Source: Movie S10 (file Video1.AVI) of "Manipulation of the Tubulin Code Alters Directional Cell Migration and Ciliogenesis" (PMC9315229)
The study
The authors knock out, overexpress or restore TTL, the enzyme that adds tyrosine back to the end of detyrosinated α-tubulin, in MDCK (dog kidney epithelial) cells. They examine microtubules, cell migration, focal adhesions and epithelial organisation.

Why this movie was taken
It is the control, MDCK cells with unmodified TTL, to be compared with a matching movie of TTL-knockout cells. Living subconfluent cells on a glass-bottomed dish at 37 °C were transiently transfected with EB1-GFP, a fluorescent form of a protein that binds growing microtubule plus ends. EB1-GFP fluorescence is shown in grey, in a single panel labelled MDCK; no other marker is shown. Fluorescence microscopy; the printed clock runs from 0 to 63 s over 22 frames, about 3 s apart. Scale bar 5 µm.

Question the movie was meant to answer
Where is EB1-GFP in these control cells, and does it move over about a minute; if so, in what direction and how fast?

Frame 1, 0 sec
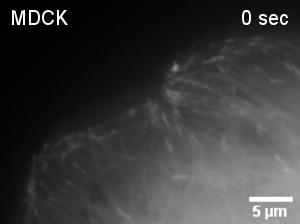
In this MDCK cell, EB1-GFP marks the ends of microtubules that are probably growing. From other work, EB1 binds the nucleotide-dependent cap of freshly added tubulin and lets go as that lattice matures, so each growing plus end carries a short comet that disappears when growth stops. TTL acts on the tubulin itself: it puts tyrosine back on detyrosinated α-tubulin, mainly on soluble dimers, so new polymer is normally tyrosine-rich. With TTL intact, this cell gives the baseline plus-end behaviour against which the knockout will be judged.

At time zero EB1-GFP sits in many separate streaks, mostly about 1–2 µm long, scattered through the thin peripheral cytoplasm and up to the free edge. Several run along the margin of the two broad lobes, while others converge on the indentation between them, where microtubule ends seem to crowd. The brightest spot lies on the right-lobe side of the indentation, perhaps several overlapping ends or an aggregate. A few longer, fainter lines suggest weak EB1-GFP binding along the lattice, common when it is overexpressed. The haze toward the cell body is probably unbound EB1-GFP in thicker, out-of-focus cytoplasm. One frame cannot show direction or speed; an outward-facing plus-end array would send most comets toward the free edge.

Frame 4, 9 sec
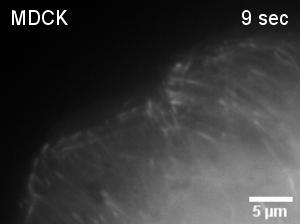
Microtubules in this cell are growing, and several are growing from the interior toward the free edge: over 9 s, individual EB1-GFP comets change position while the cell outline barely moves. One comet in the inner cytoplasm advances obliquely toward the indentation between the lobes, and another, deeper in the right lobe, heads outward until it fades. Both cover roughly 0.5–1.3 µm per 3 s, or about 0.2–0.4 µm/s, though faint ends and neighbouring comets make the matching approximate.

Growing ends keep their dense cluster at the indentation, although streaks there brighten and fade from frame to frame. Microtubules probably arrive and stop while others replace them, since EB1 normally leaves a stalled end within seconds. The brightest spot behaves differently: it loses about a quarter of its peak brightness by 3–6 s, then holds, and creeps only about 0.4 µm in 9 s. That is far slower than the comets and leaves open whether it is several slow ends or a lasting EB1-GFP accumulation. Along the left lobe, streaks realign close to the margin, suggesting that some microtubules bend and grow along the cortex.

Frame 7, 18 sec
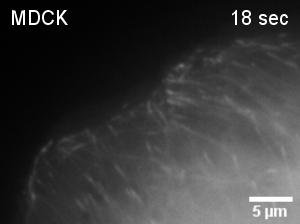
Microtubules keep growing outward in both lobes, and the longer tracks narrow the speed estimate. In the left lobe, an EB1-GFP comet advances obliquely toward the margin, covering about 2.5 µm in 9 s. In the right lobe, one comet runs toward the free edge and another toward the indentation, each covering about 2 µm. Net growth of these ends is therefore roughly 0.2–0.3 µm/s, without obvious pauses at 3 s sampling. Because the cell edge barely moves, this is extension through the cytoplasm rather than transport with an advancing edge.

Around the left lobe, EB1-GFP traces a longer, more continuous arc just inside the margin; microtubules there probably bend and grow along the cortex, although lattice-bound EB1-GFP could contribute. Fresh comets in deeper cytoplasm may be newly growing ends or ends entering focus.

The bright spot near the indentation changes shape but holds its brightness and creeps only about 0.3 µm in 9 s, so repeated arrivals at one site and a lasting EB1-GFP accumulation both remain possible.

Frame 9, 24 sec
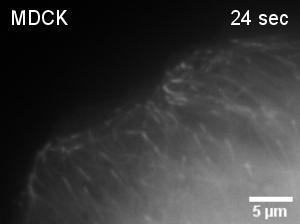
Microtubules keep growing steadily toward the periphery, and with parallel comets now easy to follow, ends in the same lobe prove to grow at different rates. In the left lobe, three roughly parallel EB1-GFP comets advance obliquely toward the free edge, each covering about 2.3–3.1 µm in 6 s (roughly 0.4–0.5 µm/s). Between them, the comet followed since 9 s keeps its slower pace, covering about 1.4 µm (0.24 µm/s). Deeper in the cell, two more move toward the indentation and the edge, covering about 1.7 and 2.5 µm. The spread is therefore between microtubules rather than a general acceleration, and their shared heading fits a polarized array with plus ends outward.

At the indentation, EB1-GFP now traces a hook just inside the margin where separate streaks ended before. A microtubule probably met the cortex and was deflected while still growing, although overlapping ends could draw the same curve. The neighbouring bright spot persists but dims, leaving its nature open. The left cortical arc becomes fainter and patchier, which suits successive growing ends better than stable lattice binding alone.

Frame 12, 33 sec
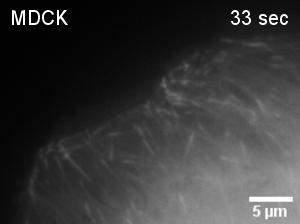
Microtubule growth is slower where plus ends run along the cortex, while ends in the interior keep extending fast. At the outer margin of the right lobe, an EB1-GFP streak creeps along the edge toward the indentation at about 0.1 µm/s, as it has since about 12 s, with other streaks following in file at a similar pace. An interior comet between the lobes covers about 1 µm in only 3 s. In HeLa cells too, ends grow about 2.5 times more slowly at the margin than in the centre, through cortical regulators (PMC4995097); here membrane resistance could brake them as well, and these frames cannot separate the two.

At the indentation, the hook brightens, lengthens and pushes its tip slowly around the margin, at under 0.1 µm/s, so its end is probably another slow cortical one.

In the left lobe, the comet followed since 9 s reaches the margin, trailing EB1-GFP for over 3 µm behind it, probably weak lattice binding or further ends on the same track. Not every plus end points outward: one short comet runs inward from near the left-lobe margin, about 2.3 µm between 27 and 33 s (near 0.4 µm/s), and another moves roughly parallel to the edge. The array is therefore mostly, not wholly, polarized.

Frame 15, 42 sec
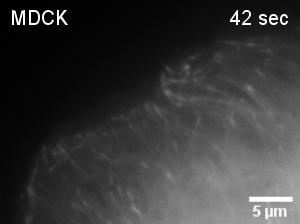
Microtubule growth continues toward the free edge, and individual ends now change pace. In the right lobe, an EB1-GFP comet heads obliquely outward about 2 µm in 9 s, but most of that comes in the first 6 s; it then slows as a compact bright spot. It may have met an obstacle or a crossing microtubule, though 3 s is too short to call it a pause. Between the lobes, another end extends about 2.5 µm (near 0.3 µm/s) and fades, probably as its growth stops or it leaves focus. Against this outward flow, the inward-running end in the left lobe keeps going for about 3 µm more (near 0.33 µm/s), so it is a sustained growth track of reversed heading, not a brief flicker; it may belong to a microtubule that turned back at the edge or started near it.

At the indentation, EB1-GFP now outlines a loop continuous with a curved line roughly 10 µm long running back into the right lobe. That is too long for one comet, so one or more microtubules probably bend around the cortex with EB1-GFP weakly along their lattice, possibly with ends following in file. Likewise, the long left-lobe streak dims in place after its leading comet reached the margin, which favours some lattice binding there too.

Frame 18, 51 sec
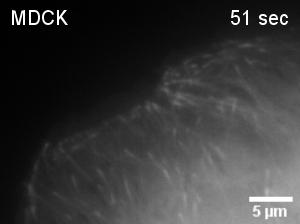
Microtubules keep growing outward, and the end that slowed in the right lobe has recovered. Its EB1-GFP comet creeps at about 0.1 µm/s for 3 s more, then stretches and runs obliquely toward the free edge at about 0.3–0.5 µm/s, dimming as it goes. It therefore probably kept a growth-competent tip through a brief slowdown, perhaps at an obstacle, rather than switching to shrinkage. In the left lobe, two comets advance about 2.5 and 3 µm in 9 s (roughly 0.3 µm/s), both toward the margin.

At the indentation, the smooth loop breaks into short, nearly parallel streaks, and its long arm turns patchy. Several separate ends therefore probably make up much of that curve, with some weak lattice signal. The compact bright spot on the right-lobe side disperses after lasting about 48 s. Over that time it crept about 1.5 µm along the margin (near 0.03 µm/s), roughly ten times slower than comets, so it was not one ordinary growing end. A lasting EB1-GFP accumulation, or a slowly shifting cortical site served by many short-lived ends, could each do this, and a focus change could contribute to the loss.

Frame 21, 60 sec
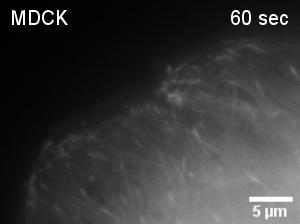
Microtubule ends are still growing toward the margin, and the indentation has gathered a fresh cluster. The short EB1-GFP streaks there at 51 s draw together and brighten into a compact patch by 60 s. It lies nearly 4 µm from where the compact spot dispersed, at a second site that held a cluster in the opening frames and has never been empty of EB1-GFP. This second site apparently lasts while the growing ends visiting it turn over; local cortical capture or simple funnelling by membrane shape could both do this.

Between the lobes, an interior comet brightens and heads toward the indentation, covering about 1.1 µm in the last 3 s (near 0.35 µm/s), with a faint tail along its track that suggests weak lattice binding. Another end enters from the deeper right lobe, also heading outward. In the left lobe, a comet nearing the margin slows from about 0.3 to 0.17 µm/s but keeps advancing, consistent with the slower growth seen near the cortex. At the top of that lobe, one end pushes beyond the line where other comets stop: a faint streak appears there at about 54 s and moves outward by 60 s. A microtubule has probably entered thin cytoplasm beyond the usual comet zone.

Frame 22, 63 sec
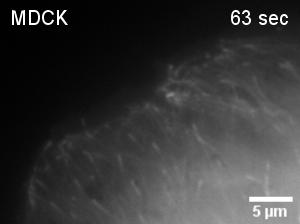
Microtubules go on growing outward to the end of the record, each at its own pace. In the left lobe, EB1-GFP comets advance toward the margin by roughly 0.6–1.3 µm in 3 s (about 0.2–0.44 µm/s), the slowest being among those already close to the edge. The comet between the lobes, fast just before, now gains only about 0.4–0.6 µm but keeps its tail, so growth has probably slowed without ending. The end beyond the left-lobe comet margin is still there and has crept about 1 µm outward since 54 s (near 0.12 µm/s). So the comet margin is not an absolute barrier, and the cell probably reaches past it.

At the indentation, the patch sharpens into a short bright streak at nearly the same place, consistent with a persistent contact site. A faint curve several micrometres long in the right lobe again suggests some lattice binding or ends in file.

Over the minute, this control cell holds its outline to within about half a micrometre while plus ends mostly grow outward, commonly at 0.2–0.45 µm/s, and near 0.1 µm/s along the right-lobe cortex. Any effect of TTL needs the knockout comparison.

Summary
Microtubules in this control MDCK cell grow mainly from the interior toward the free edge, and EB1-GFP marks their growing plus ends as short comets. From other work, EB1 binds freshly assembled tubulin and leaves as the lattice matures, so the comets move although individual EB1 molecules exchange. At 0 s, streaks fill the peripheral cytoplasm and crowd at the indentation between the two lobes. From 9 to 24 s, comets advance obliquely outward, at different rates even within the left lobe. From 12 to about 54 s, streaks creep in file along the right-lobe margin. One end in the left lobe runs inward from 27 to 42 s. One right-lobe end slows around 42–45 s, then resumes by 51 s. At the indentation, a compact spot lasts about 48 s before dispersing, and a second site carries a hook, a loop and finally a bright patch at 60–63 s. From 54 s, one end pushes beyond the left lobe's comet margin. The outline barely changes, so growing ends turn over inside a nearly stationary cell.

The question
EB1-GFP sits in comets, mostly 1–2 µm long, throughout the peripheral cytoplasm, along the margin and densely at the indentation, over a diffuse haze that is probably unbound protein. It moves, mostly outward; some ends follow the margin, and one clearly ran inward for about 5 µm. Eleven interior tracks lasting 9–27 s averaged 0.23–0.43 µm/s (median about 0.29), whereas the leading right-margin streak averaged about 0.09 µm/s over 42 s. The movie answers location and general direction clearly, and speed reasonably for this one cell; the tracks were chosen for being easy to follow, and 3 s sampling leaves some matches uncertain. It cannot by itself show what TTL does.

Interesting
First, EB1-GFP keeps gathering at the indentation, at one site throughout (bright at 0, 24–42 and 60–63 s). The cortex there may capture growing ends, or its shape may funnel them. I am fairly sure of the recurrence, unsure of the cause. The separate compact spot crept at only 0.03 µm/s, so it could instead be an EB1-GFP accumulation. Imaging EB1 with CLASP, LL5β and paxillin, then depleting CLASP, would test capture.

Second, ends along the right margin grow about three times more slowly than interior ends (12–54 s), and one left-lobe end slowed as it neared the edge (51–60 s). In HeLa cells, cortical complexes slow growth at the margin about 2.5-fold (PMC4995097); resistance from the membrane could also contribute. Confidence is moderate for the slowing and low for the cause. Automated tracking with a membrane marker and faster frames, with and without KANK1 depletion, would test it.

Third, a faint streak crosses the left lobe's comet margin and creeps about 1 µm outward between 54 and 63 s. A microtubule may have entered a thin, largely microtubule-poor lamella, so the comet boundary may not be the true cell edge. Confidence is moderate for the movement and low for the lamella; membrane, actin and tubulin labels under TIRF would settle it.

